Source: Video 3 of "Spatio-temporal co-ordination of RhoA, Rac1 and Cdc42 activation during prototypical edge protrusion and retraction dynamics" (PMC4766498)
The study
The authors use a programmable microfluidic chip to give REF52 rat embryonic fibroblasts, plated on fibronectin in starvation medium, a timed pulse of a growth factor or drug, then wash it out. They film the cell edge, actin, adhesions and, in other movies, Rho GTPase activity.

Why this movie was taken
It follows adhesions and actin together in one cell before, during and after a pulse of PDGF (platelet-derived growth factor; 40 ng/ml in the inlet, pulse described as 30 min). Left panel: Lifeact-mCherry (F-actin), epifluorescence, inverted contrast, so darker means more signal. Right panel: magnified view of the red box, showing VASP-GFP (adhesion marker) by TIRF, colour-coded for intensity (black/purple low, yellow/red high). The "+ PDGF" label at the right edge is dim in the first and last frames; a red bar marks the pulse. Clock is hours:minutes, 00:00 to 02:12, about 2 min per frame. Scale bars 10 µm.

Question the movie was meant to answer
Do the cell edge, F-actin and adhesions change when PDGF is added and removed, and if so how, when and where?

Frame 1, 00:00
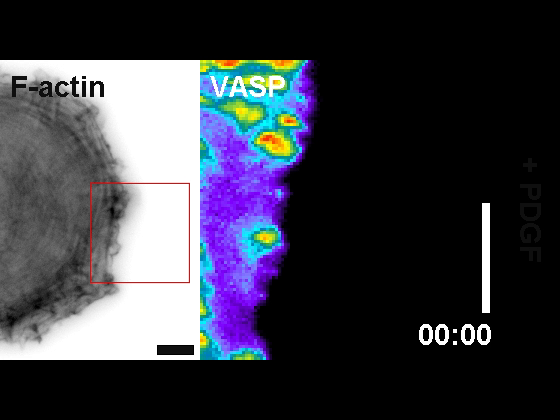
A starved REF52 fibroblast is holding on to fibronectin before it receives any growth factor. Integrins grip the matrix and connect through talin and vinculin to actin bundles pulled by myosin II, while VASP, bound at these adhesions, helps actin filaments elongate. VASP also collects at the tips of protruding lamellipodia, so it can report on both anchorage and protrusion. In fibroblasts generally, PDGF activates its receptor tyrosine kinase, then PI3K and Rac, which drives Arp2/3-dependent branching of actin and pushes the membrane outward; new adhesions form under the advancing sheet. The pulse and washout ask whether this response needs continued receptor stimulation or outlasts it.

For now the cell looks contractile and anchored rather than spreading. F-actin runs in arcs and bundles parallel to the margin, with short, ragged folds or spikes at the edge, denser along one flank. In the magnified region VASP is concentrated in a few large patches just behind the membrane, including one isolated adhesion, with only weak diffuse signal between them. No continuous VASP line follows the edge, which argues against a broad active lamellipodium here, probably reflecting low Rac activity. One frame cannot show whether the edge is still or fluctuating, or whether the adhesions are turning over.

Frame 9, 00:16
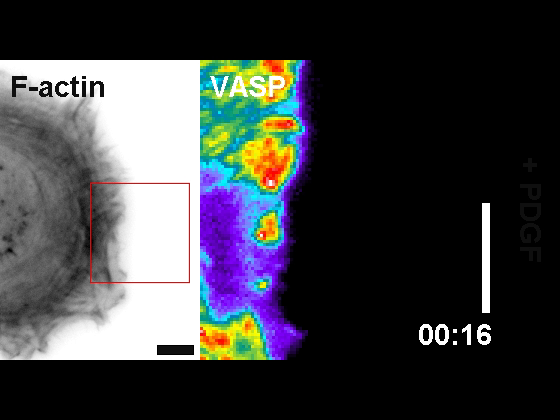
The starved fibroblast is reinforcing its grip while its margin redistributes, and PDGF has not yet arrived. VASP accumulates in the adhesion clusters at both ends of the magnified region, which grow and brighten mainly after about 00:06. The isolated adhesion first fades, then enlarges from 00:08, while a faint spot below it flickers near the edge and becomes a small adhesion by 00:12–00:16. So adhesions turn over and grow at baseline. The cytoplasm between them does not brighten to match, so a general rise in illumination or TIRF depth is unlikely to explain this. Probably myosin tension is recruiting VASP to stressed integrin sites.

The edge moves in opposite directions at once. It fills a shallow notch beside the lower cluster by about 3 µm, and a thin actin sheet beyond that cluster pushes out by up to about 4 µm, while the flank beyond the upper cluster draws in by about 2 µm; VASP still forms no continuous leading line. F-actin changes from smooth arcs along the margin to more ragged, outward-pointing bundles and spikes. Dark actin puncta also appear deeper in the cell, but a focus shift may contribute, so their identity stays open.

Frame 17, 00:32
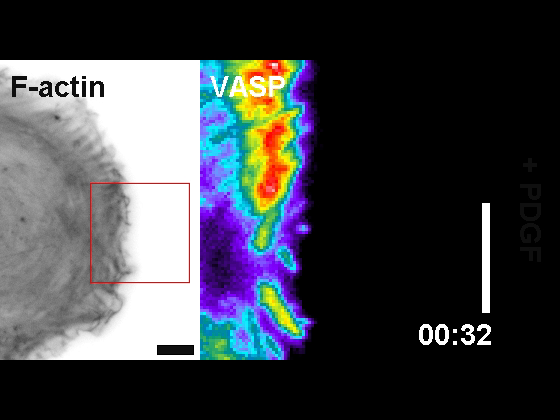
The fibroblast, still without PDGF, is replacing adhesions and letting part of its margin retract and refill, so edge remodelling has a stimulus-independent baseline. A new VASP adhesion appears at 00:18 where a small lobe of the edge had pushed out, brightens by 00:22, and lengthens mostly inward by 00:26. Such growth is typical of adhesions pulled along an actin bundle by myosin, though tension is not measured here. A second, weaker adhesion forms near the membrane by 00:24 and is still there at 00:32.

Older sites lose VASP: the small adhesion below the isolated one is gone by 00:26, the lower cluster breaks up, and the isolated adhesion peaks around 00:22, then thins and joins the upper cluster. The cytoplasm also dims by 00:30, so part of the late fading may be optical.

Beside the new adhesions the edge advances about 2 µm, without a continuous VASP line. The flank beyond the upper cluster does the opposite: its dense actin edge withdraws by about 5–7 µm by 00:26–00:28, leaving a comb of parallel spikes, probably retraction fibres, and a thin actin sheet refills the space by 00:32. Arcs and the dense marginal actin band become less distinct, probably reflecting local actin reorganisation, although a focus change could contribute.

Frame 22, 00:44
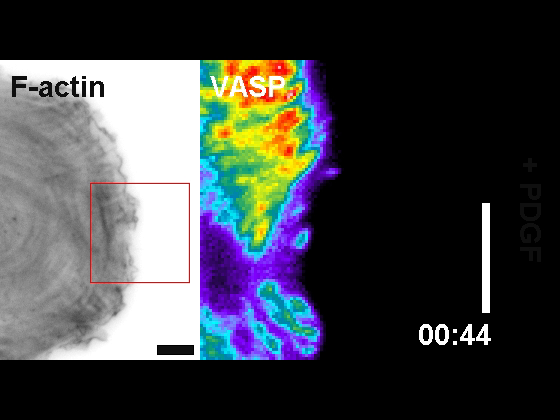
The starved fibroblast is still without PDGF, and it is dividing its grip among more, narrower adhesions while the edge creeps outward. In the upper cluster, the densest VASP region near the membrane fades between 00:32 and 00:38, while territory farther inside brightens into a fan of streaks. Because these changes are opposite, an overall optical change cannot explain them; VASP has probably redistributed among adhesions lengthening inward.

Curled actin folds flare along both flanks at 00:36 and are gone by 00:38, so the cell can ruffle briefly by itself, though focus softens at 00:38. A dense F-actin bundle parallel to the margin becomes clear by 00:38–00:40 and overlaps the fan. It may be a contractile arc pulling on these sites.

A small VASP-bearing projection at 00:36 is continuous with the cluster by 00:38, suggesting that new adhesion anchors the advance. The lower adhesion forks and dims as its lobe rounds out; both regions gain roughly 1–1.5 µm, while the notch between hardly moves. One small adhesion near the membrane persists, but the weaker one beside it is gone by 00:36.

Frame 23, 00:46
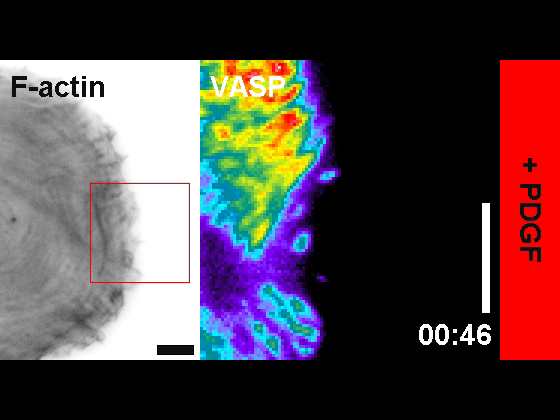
PDGF has just reached the fibroblast, and its adhesions have not yet visibly responded. The VASP fan and the forked lower adhesions keep nearly the same layout, the small adhesion near the membrane persists, and the dense actin bundle still overlaps the fan. The receptor can signal within a minute or so, but the cell has had at most about one frame interval of exposure, probably too little for Rac-driven branching to move the edge or for adhesions to be rebuilt.

The margin shows no burst of ruffling either. Its wavy actin folds give way in places to short, outward-pointing spikes, and a small projection beside the fan gains VASP at its tip, while a faint VASP spot appears just beyond the notch. These could be filopodium-like probes or nascent contacts. The projection was already present at 00:44 and similar spikes occurred at baseline, so PDGF cannot yet be credited; a focus shift may also alter how sharp the folds look. There is still no continuous VASP line to indicate a lamellipodium.

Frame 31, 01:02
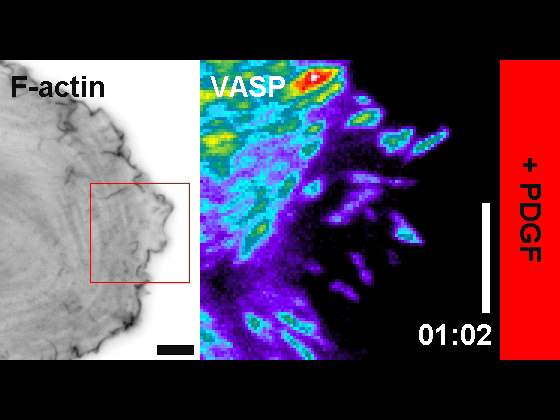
PDGF has now switched the fibroblast from creeping to protruding, as a sheet that anchors itself as it goes. At 00:48 curled F-actin folds thicken along both flanks; by 00:50–00:52 ruffles line the margin, and at 00:50 a new VASP adhesion appears about 3 µm ahead of the old ones. More adhesions follow farther out by 00:56 and 01:00. By 01:02 a tip in the magnified region has gained roughly 10 µm and the rest of the visible margin about 3–6 µm. One flank refilled 5–7 µm at baseline, but there it only recovered lost ground; now nearly the whole margin gains at once. This lag and sequence fit PI3K–Rac–Arp2/3 signalling, though none is measured here; mouse fibroblasts need Rac1 for the dorsal ruffles PDGF raises within minutes [PMC3817791].

The first forward adhesion enlarges until 00:54–00:56, then dims and breaks up as newer ones form ahead, so grip moves forward by replacement. The VASP projection from 00:46 did become a lasting adhesion. The old fan stays put but loses VASP. The drop at 00:48 also dims the cytoplasm and may be partly optical; later losses occur while a new adhesion beside the fan becomes intense, so VASP has probably been released as the dense actin bundle there thins. The rim still lacks a VASP line, perhaps because ruffles lift it out of the TIRF field.

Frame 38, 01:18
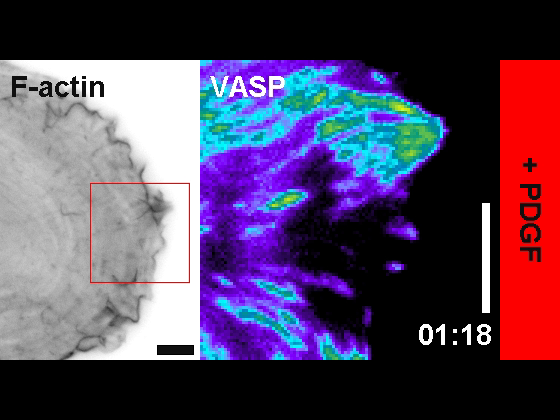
The PDGF-stimulated fibroblast now consolidates the ground it gained, and its advance becomes uneven. The foremost tip holds almost the same position, while the notch below it pushes out by about 2–3 µm by 01:12–01:14 and then gives part of this back.

At the stalled tip, two forward adhesions widen and fuse by 01:10–01:12 into a fan-shaped VASP plaque that spreads inward and sideways. F-actin gathers there into a dense tuft by 01:18, so the tip is probably becoming a traction corner where actin and myosin load clustered integrins, though neighbouring adhesions too close to resolve could also look like one plaque.

Most of the old fan disperses between 01:06 and 01:12, but one adhesion in its former territory strengthens through 01:18. The foremost adhesion below the tip fades as the lower group lengthens. These opposite fates point to local selection of adhesions rather than a general optical change. Ruffles keep appearing and shifting, including behind the rim, so protrusive signalling probably persists; PDGF is still present.

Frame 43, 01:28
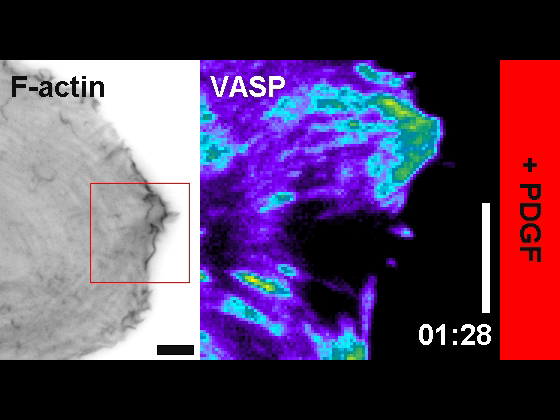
The fibroblast, still in PDGF, has nearly stopped advancing at its tip and is re-sorting its adhesions, so continued stimulation no longer guarantees net protrusion. The VASP plaque keeps its front in place while streaks behind it fade, leaving a compact crescent along the membrane. VASP contacts on the outer flank of the tip spread and lengthen over about 1–2 µm, although the actin edge there does not advance to match.

The isolated adhesion behind the notch loses VASP by 01:24, while one in the lower group brightens by 01:26. Its long neighbour breaks up, then reappears shorter and broader. Overall brightness flickers, but these opposite fates point to local control, probably by differences in tension or turnover.

Between the two anchored regions, F-actin shows that the cell extends over an area nearly free of VASP in TIRF, with only small contacts at its rim. This sheet is probably lifted or weakly attached. Ruffles still form and vanish within a frame or two, but by 01:26–01:28 they have thinned on both flanks and persist mainly at the tip. Protrusive activity is therefore weakening before PDGF is removed, perhaps because receptor signalling adapts, which is not measured here.

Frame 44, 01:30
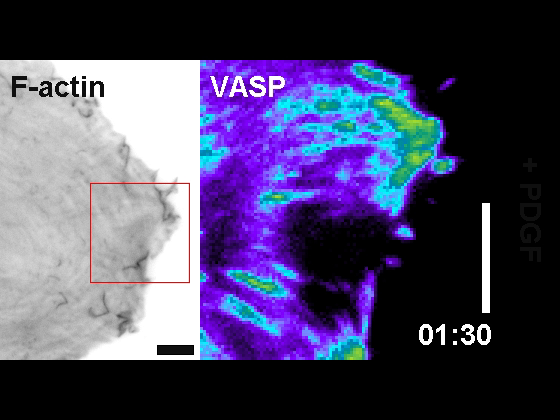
The fibroblast keeps protruding and making contacts as PDGF is removed, so its motile machinery has not yet visibly shut down. On the outer flank of the tip, a row of actin spikes now reaches about 4–7 µm beyond the edge of one frame earlier, and a weak VASP streak lies beneath it. On the other side of the tip, a new VASP site about 2 µm long appears just ahead of the plaque, where there was only a faint trace at 01:28. It lies beneath an F-actin projection that already reached past the plaque and has now broadened into a ruffled lobe. This is probably a nascent adhesion catching the underside of that lobe, though it must persist to count as anchorage.

The long actin fold beside the tip breaks into shorter ruffles and spikes, much like the rapid turnover seen during stimulation. Plaque and older adhesions mostly keep their positions. With at most one frame interval since the switch, none of this can be credited to washout: receptors already engaged or internalised, and downstream PI3K and Rac activity, may still be signalling, but neither is measured here.

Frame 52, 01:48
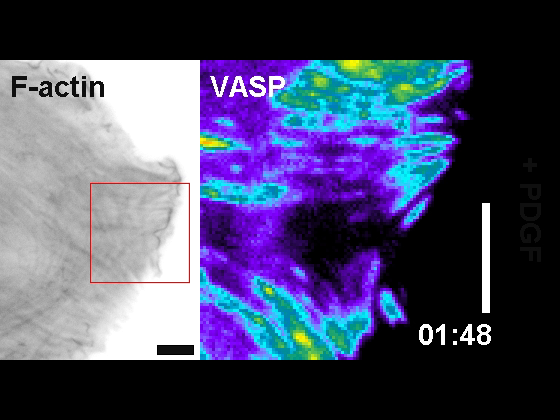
After PDGF removal, the fibroblast's ruffling subsides and it shifts toward stronger, more bundled anchorage, without giving back all the ground it gained. Curled F-actin ruffles behind the rim are largely gone by 01:36–01:38, 6–8 min after the switch. By 01:44–01:48 straighter bundles emerge, some running inward from the margin. Probably Rac–Arp2/3 activity is falling while myosin-driven bundling recovers, though neither is measured and focus varies.

The new VASP site from 01:30 did persist, brightening and joining the edge cluster by 01:36, while the plaque splits into streaks. VASP instead builds into a large cluster beside the lobe gained on the tip's outer flank, which holds and widens. The lower adhesions thicken and lengthen by 01:46. The isolated adhesion peaks at 01:38–01:40, then dims as it extends inward, so the gain is not purely optical.

The edge does not respond uniformly. Between the anchored regions it still advances about 2–3 µm beside the lower group, with a new adhesion beneath it by 01:44, whereas the lower flank beyond the magnified region pulls back by about 4–8 µm, leaving fine spikes that are probably retraction fibres.

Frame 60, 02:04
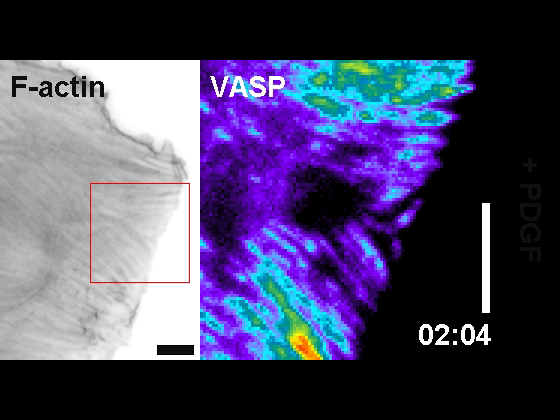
About half an hour after PDGF removal, the fibroblast is swapping its ruffled rim for a straighter edge backed by parallel actin bundles, and re-sorting its adhesions to match. The curled folds between the anchored regions shrink by 01:56–01:58, leaving a smooth concave margin. By 02:02–02:04 the margin is straight, mainly because the corner below that hollow withdraws by about 3–5 µm and the hollow itself draws in by 1–3 µm; straight F-actin bundles run inward from it. Elsewhere the cell spreads: the outer flank of the tip pushes out by about 5–8 µm, and the lower flank moves out again by about 4–7 µm, so its earlier pullback was temporary.

An outer VASP adhesion joins the lower cluster by 01:54–01:58; this region then becomes oblique streaks by 02:02, which narrow the VASP-poor gap. One long lower adhesion reaches very high intensity by 02:00–02:04, while the isolated adhesion disappears by about 01:56 and the middle edge cluster dims. Myosin is probably loading bundle-linked adhesions as the straight margin draws in, though tension is not measured. Small ruffles persist near the tip, so protrusive activity has not stopped everywhere.

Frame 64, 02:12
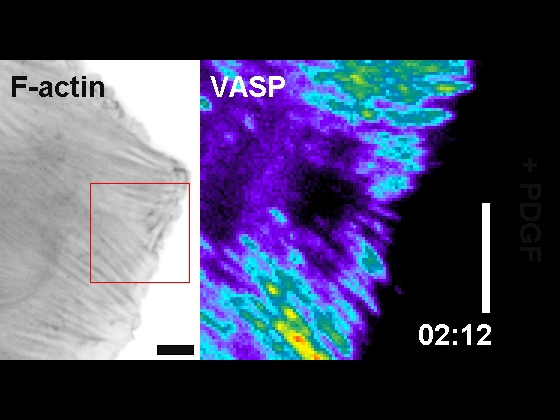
The fibroblast ends the movie about 40 minutes after PDGF removal with strengthening grip and slow spreading, yet it can still ruffle, so washout has not returned it fully to its starting state. The adhesion streak below the notch becomes shorter and broader from 02:08, gaining VASP at its outer end. The middle edge cluster, which had dimmed, regains VASP by 02:10–02:12, so its weakening was temporary. The brightest lower adhesion holds, while other sites in its group brighten. An outer contact at the notch nearly disappears by 02:06, so selection among adhesions continues.

Ruffles flare and fade along both flanks, and the outer flank gains about 2–4 µm. A ruffled F-actin lobe then forms beside the tip at 02:12. It reaches beyond the VASP footprint, which has drawn back about 1–2 µm there, so it is probably lifted off the matrix. Thick bundles converge on the tip, consistent with traction, and bundles along the margin now run mostly inward rather than parallel to it. Local protrusion apparently coexists with contractile anchorage, and the ground gained under PDGF is kept overall, although one cell cannot separate lasting PDGF effects from baseline fluctuation.

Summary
The fibroblast moves by coupling two machines: actin assembly pushes the membrane outward, while integrin adhesions, reported by VASP, grip fibronectin and anchor actin bundles. From 00:00 to 00:44 the starved cell is anchored but not static: adhesions form, lengthen and vanish, one flank retracts by 5–7 µm and refills, and ruffles flare briefly, while actin arcs lie mostly parallel to the margin. PDGF appears at 00:46. Ruffling rises from 00:48 and a new adhesion lies ahead of the old ones at 00:50; by 01:02 a tip has advanced about 10 µm and the rest of the margin 3–6 µm, with grip moving forward by replacement, as expected for PI3K–Rac–Arp2/3 signalling, which was not measured in this cell. From about 01:02 to 01:28 net advance stalls, a VASP plaque forms at the tip, older adhesions disperse, and ruffling thins. After removal at 01:30, ruffling falls to baseline levels by 01:36–01:38. The lower flank pulls back 4–8 µm and later recovers, the tip's outer flank keeps spreading, and from 01:44 bundles increasingly run inward from the edge as adhesions strengthen, probably under myosin tension. Ruffles still flare locally at 02:12.

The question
Partly answered. Edge, F-actin and adhesions all change after PDGF addition: ruffles occupy several times more of the rim from 00:50 than at baseline, new forward adhesions appear from 00:50, and nearly the whole visible margin gains ground by 01:02. The gain is strongest at one tip. Speed alone does not set it apart, because one flank refilled 5–7 µm within a few minutes before PDGF; coordinated gain of new ground and sustained ruffling do. Net advance and then ruffling slow before removal. After 01:30, ruffles vanish within about 8 min, inward-running bundles appear, and adhesions thicken, but the visible cell area is kept and even rises slightly. The onset is convincing; the washout effect is less so, because slowing began in PDGF and adhesions also grew at baseline. In the paper's companion edge movie (Movie S1), another cell shrank back over half its gain after washout, so keeping ground may be particular to this cell. One cell without a mock pulse cannot establish cause. The bar marks about 42–44 min, not 30.

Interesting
First, actin arcs parallel to the edge at 00:00 are replaced by bundles running inward from it at 02:12. Parallel order weakens in PDGF but reverses only after removal, from about 01:44 onward, so washout or the adhesions built earlier may set it. The change is clear; its cause is uncertain. Mock pulses, longer filming and myosin or formin inhibition would test it.

Second, adhesion VASP is very high at 00:44, much lower at 01:18 and partly recovered in area, but hardly in peak intensity, by 02:12. Protrusion may draw VASP from adhesions or lower their tension: Rho-kinase inhibition makes VASP leave adhesions within minutes [PMC3767655], and VASP also falls sharply in the paper's own Y-27632 movie. Yet tension may not be simply low, because edge RhoA signal rises during PDGF in the companion biosensor cell. Confidence is moderate, since TIRF depth may vary and part of the 00:48 drop is general. Traction microscopy, VASP FRAP and a second adhesion marker would help.

Third, at 01:18–01:30 an actin-containing sheet spans a VASP-poor gap between anchored regions, which narrows later. The cell may bridge weakly attached membrane before gripping beneath it. Confidence is moderate, because VASP-poor adhesions remain possible. Interference reflection with a membrane marker and paxillin would distinguish these.

